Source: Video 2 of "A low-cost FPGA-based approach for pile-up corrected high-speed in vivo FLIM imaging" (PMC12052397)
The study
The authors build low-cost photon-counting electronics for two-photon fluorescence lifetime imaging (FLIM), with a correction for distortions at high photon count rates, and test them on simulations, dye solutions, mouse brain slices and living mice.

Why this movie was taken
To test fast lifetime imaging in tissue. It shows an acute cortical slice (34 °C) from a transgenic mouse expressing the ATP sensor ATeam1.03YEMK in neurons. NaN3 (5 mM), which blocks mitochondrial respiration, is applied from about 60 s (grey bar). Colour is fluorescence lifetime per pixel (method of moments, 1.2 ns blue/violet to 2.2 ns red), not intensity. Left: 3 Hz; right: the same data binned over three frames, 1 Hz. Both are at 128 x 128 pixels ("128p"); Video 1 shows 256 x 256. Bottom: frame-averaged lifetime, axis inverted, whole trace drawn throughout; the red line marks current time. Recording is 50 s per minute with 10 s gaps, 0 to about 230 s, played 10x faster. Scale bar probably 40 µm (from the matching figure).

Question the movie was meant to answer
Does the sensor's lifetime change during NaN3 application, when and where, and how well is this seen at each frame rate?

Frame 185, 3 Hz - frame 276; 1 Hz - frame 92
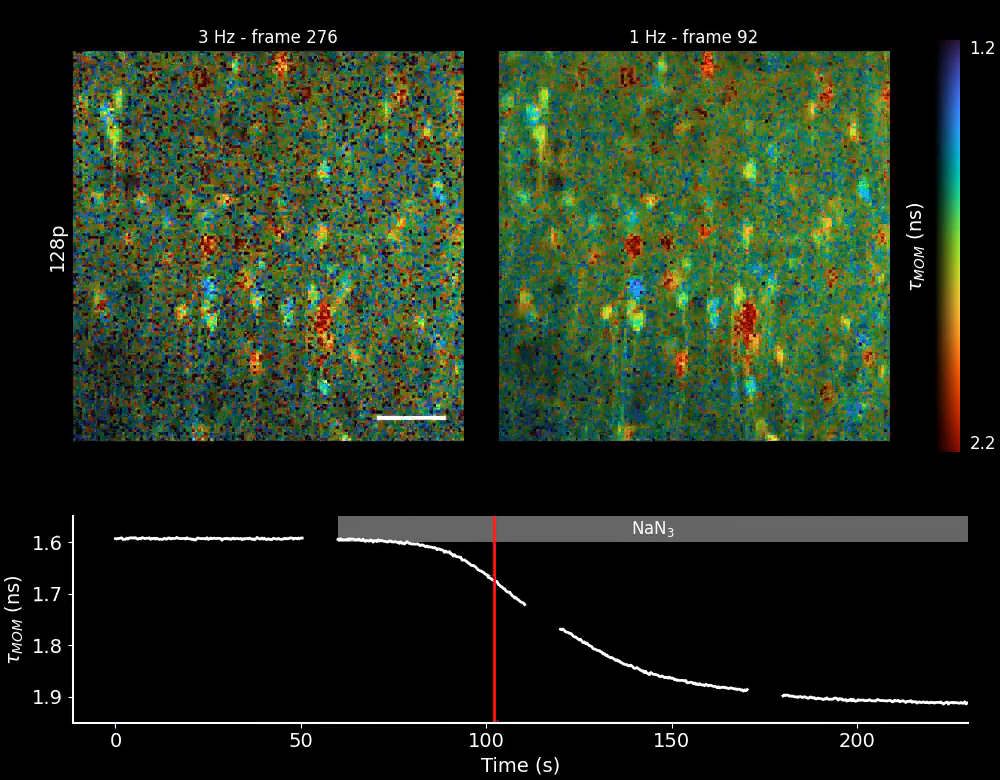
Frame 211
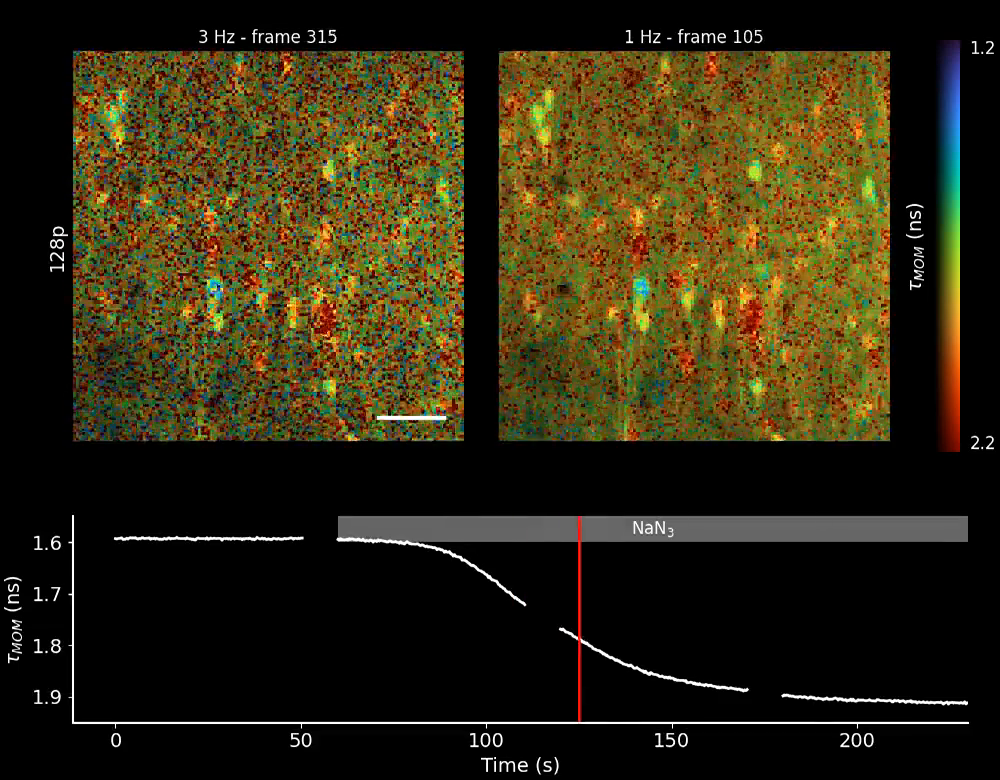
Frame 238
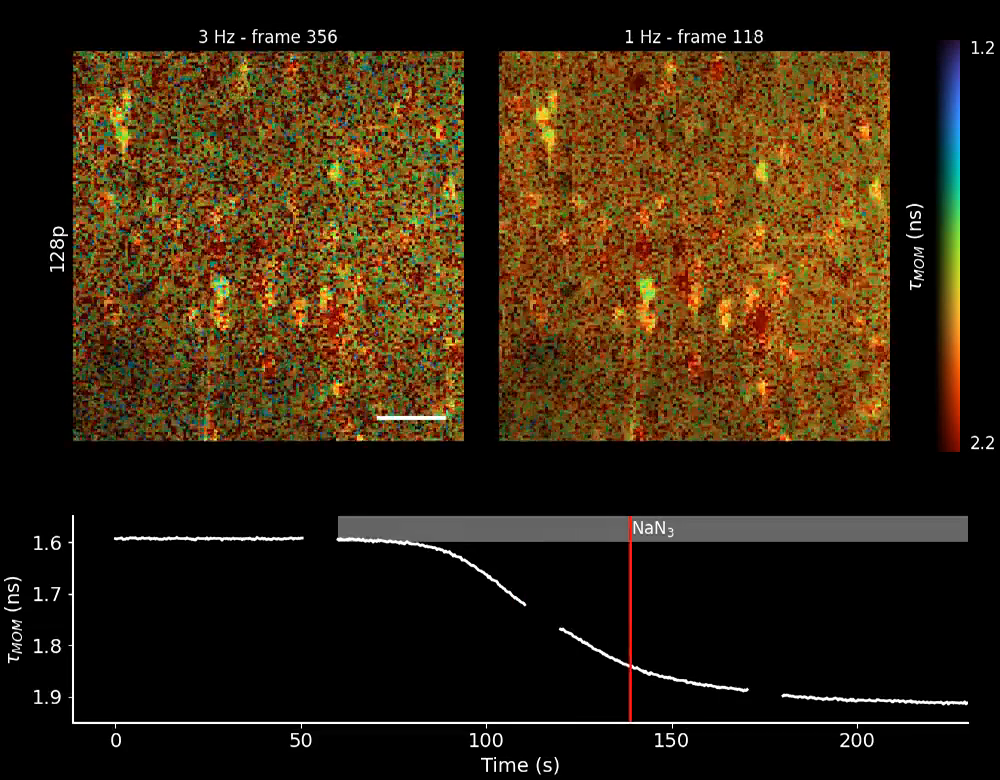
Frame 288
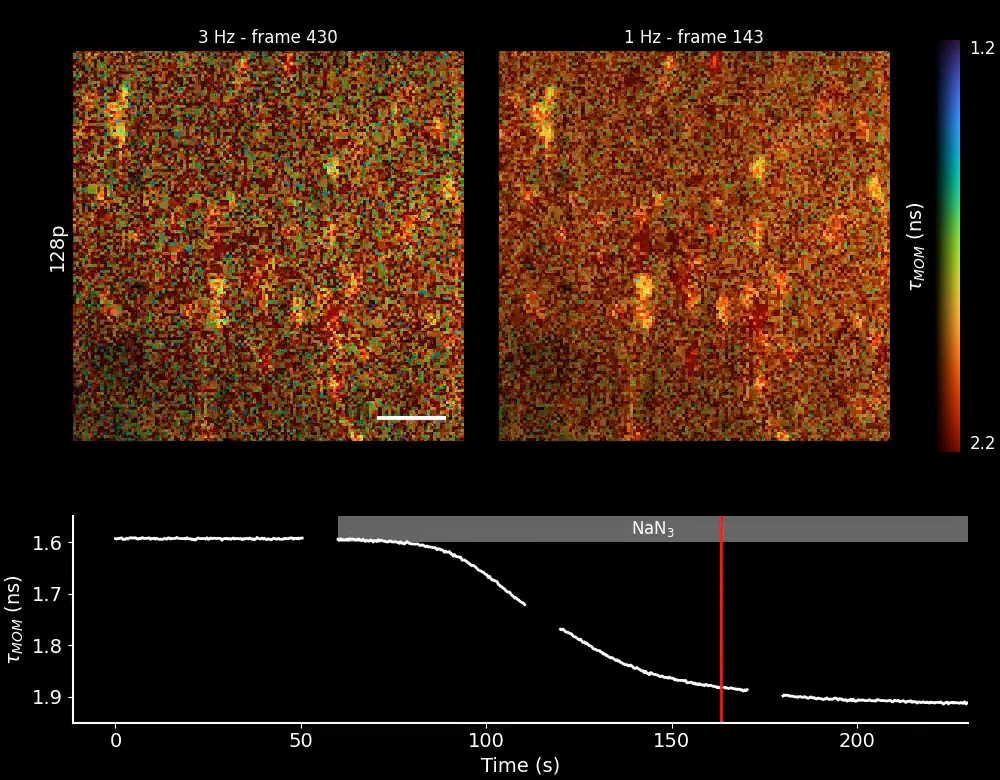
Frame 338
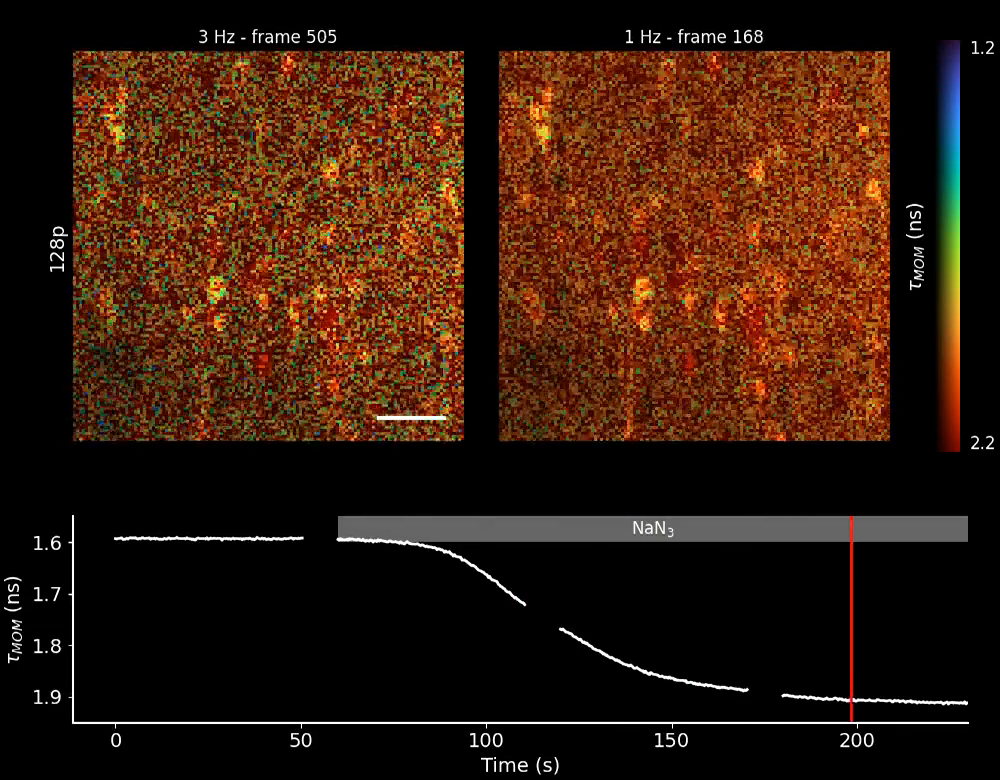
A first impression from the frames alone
The longest-holding cell body loses ATP late and abruptly, more like a buffer running out than low demand. In the frames this body stays clearly shorter-lived than everything around it through file frame 218 (about 129 s), then looks close to its lower neighbour by frame 229 (about 134 s). In the notes (256 x 256 version) it lengthens from about 1.59 to 1.75 ns between 125 and 139 s, roughly 0.011 ns per second, about twice the fastest field-average slope. Inference: lower demand alone should give a late but slow decline. A long hold followed by a steep one looks more like a reserve (phosphocreatine, glycogen or glycolytic substrate) running out, or a cell-autonomous depolarization that suddenly raises pump demand. The touching neighbour fell much earlier, so drug arrival is an unlikely cause. A sigmoidal sensor response steepens any fall, and the field average is blurred by mixing cells, so the slope must be compared cell by cell.

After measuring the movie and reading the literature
Late ATP loss, ordinary steepness among cells
One neuron in a mouse brain slice was the last of 35 to lose its ATP signal after respiration was blocked, and its fall, though twice as steep as the image average, was no steeper than in 6 of 23 early cells, so the steepness alone does not show that a reserve ran out.

When respiration is blocked, a neuron can live for a while on glycolysis and stored phosphate. The question was whether the cell body that holds its ATP longest then fails in a special way. What would decide the cause (voltage or calcium imaging, creatine kinase or glycolysis block) is absent, so only timing and slope can be judged.

The observation is real. The upper body stays near 1.48 ns until about 85 s, creeps to 1.58 by 122 s and climbs to 1.73 by 138 s. It has the latest half-time of 35 somata, 132 s, though four others lie at 128-130 s. Its touching neighbour reached half at 103 s, which argues against drug arrival. Its centre and brightness are steady after registration, although its area grows and the tissue drifts. Its 14 s slope, 0.0114 ns/s, is twice the field average.

The field average is the wrong yardstick. In equal discs, 18 of 35 cells reach twice that average, and 6 of 23 early cells are as steep as this body or steeper. It ranks 7th, or 11th when scaled by amplitude. Steepness alone is therefore no mark of a reserve running out or of a sudden depolarization.

The proposed refutation, equal slopes in early and late cells, is not met either. Late cells are gentler as a group (medians 0.0090 and 0.0128 ns/s, p = 0.003), as lower demand would predict, and this body is the steepest of the 12 late ones. That leaves a longer-lasting supply at ordinary demand possible. But the trend weakens with other onset measures (+0.12 for 10% time, -0.23 for a fitted curve), slope follows amplitude (rho 0.52), this body starts lowest, and the 10 s gap lies within the main rise in 31 of 35 cells. The hypothesis that late onset goes with a steeper fall is contradicted across cells. The mechanism in this one cell cannot be told.

The other movie is the same recording (noise correlation 0.40 for matched frames, -0.03 for mismatched), so nothing repeats independently.

The paper plots only the frame average; Figs. 4, 5 and S4-S6 give no single-cell ATP time course, although Fig. 5a shows the late body blue. The nearest paper, PMC5415357, shows the same hold and fast fall under 5 mM azide in axons with this sensor. What is added is a spread of start times and slopes among 35 somata in one slice. Gap-free raw data with per-cell fits would be the next step.

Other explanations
These are reasons for the late start; none was tested directly.
1. Larger reserve or glycolytic supply in soma 2 (about 35%). For: long hold, then the steepest fall of 12 late cells. Against: 6 of 23 early cells fall as steeply, so steepness is not its signature.
2. Lower demand (about 25%). For: late cells as a group fall more gently (p = 0.003). Against: soma 2 does not; sensor nonlinearity and its low baseline could hide a difference.
3. Sudden cell-autonomous depolarization (about 15%). For: steep fall; area grows. Against: area was growing before the fall, and tissue movement is field-wide and begins earlier; no electrical record.
4. Drug arrival (about 10%). For: soma depth is unknown. Against: the touching lower body reached half at 103 s, 29 s earlier.
5. Motion or focus loss (about 5%). Against: steady centroid and brightness. For: the shift coincides with the fall.
6. Colour decoding (under 5% for timing): same timing in three decodings.
The rest is unlisted, for example mitochondrial content.

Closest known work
Nearest: PMC5415357 (opened by keyword): neuronal ATeam1.03YEMK mice, optic nerve, 5 mM azide with 10 mM glucose; ATP holds about 1.8-3 min, then falls fast, and with glucose also removed the fall starts at 0.5 min. Same sensor, drug and hold-then-fall; there in axons. Left as new: differing start times and slopes of neighbouring cortical somata, in one slice.
PMC4740490 (opened by keyword): cell-to-cell variability of ATP in cultured cerebellar neurons under glutamate, with switch-like collapse predicted by a model. Same idea of individual failure; different insult.
PMC7186936 (opened by keyword): ATeam in slice-culture neurons; size of ATP drop varies between neurons in network activity. No azide slope analysis in the passages read.
PMC10705779 (opened by keyword): chemical ischemia in neocortical slices, ATeam in astrocytes; different cell type.
Ten searches of titles and abstracts gave no paper comparing onset with slope across cortical somata under azide; this is a limited search.

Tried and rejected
- Twice the field slope as proof of abruptness: rejected, 18 of 35 cells reach it.
- A shared fall in all cells, claimed in my first draft: withdrawn, late cells are gentler as a group (p = 0.003), and 7 of 17 gap-free cells take 22-49 s from 1.60 to 1.74 ns.
- My comparison with eight early cells picked as brisk: replaced by all 23 early cells.
- Onset against time from 1.60 to 1.74 ns (rho -0.80): not used, driven by cells starting near 1.60 ns.
- 25-75% rise time: unusable, the gap lies inside it in 31 of 35 cells.
- Neuropil subtraction (soma 2 flat near 1.38 ns until about 120 s; peak 0.022 ns/s, early examples 0.018-0.046): an estimate only, brightness scaling unknown.
- Video 1 as a repeat: same recording.
- Two failed scripts were rewritten.

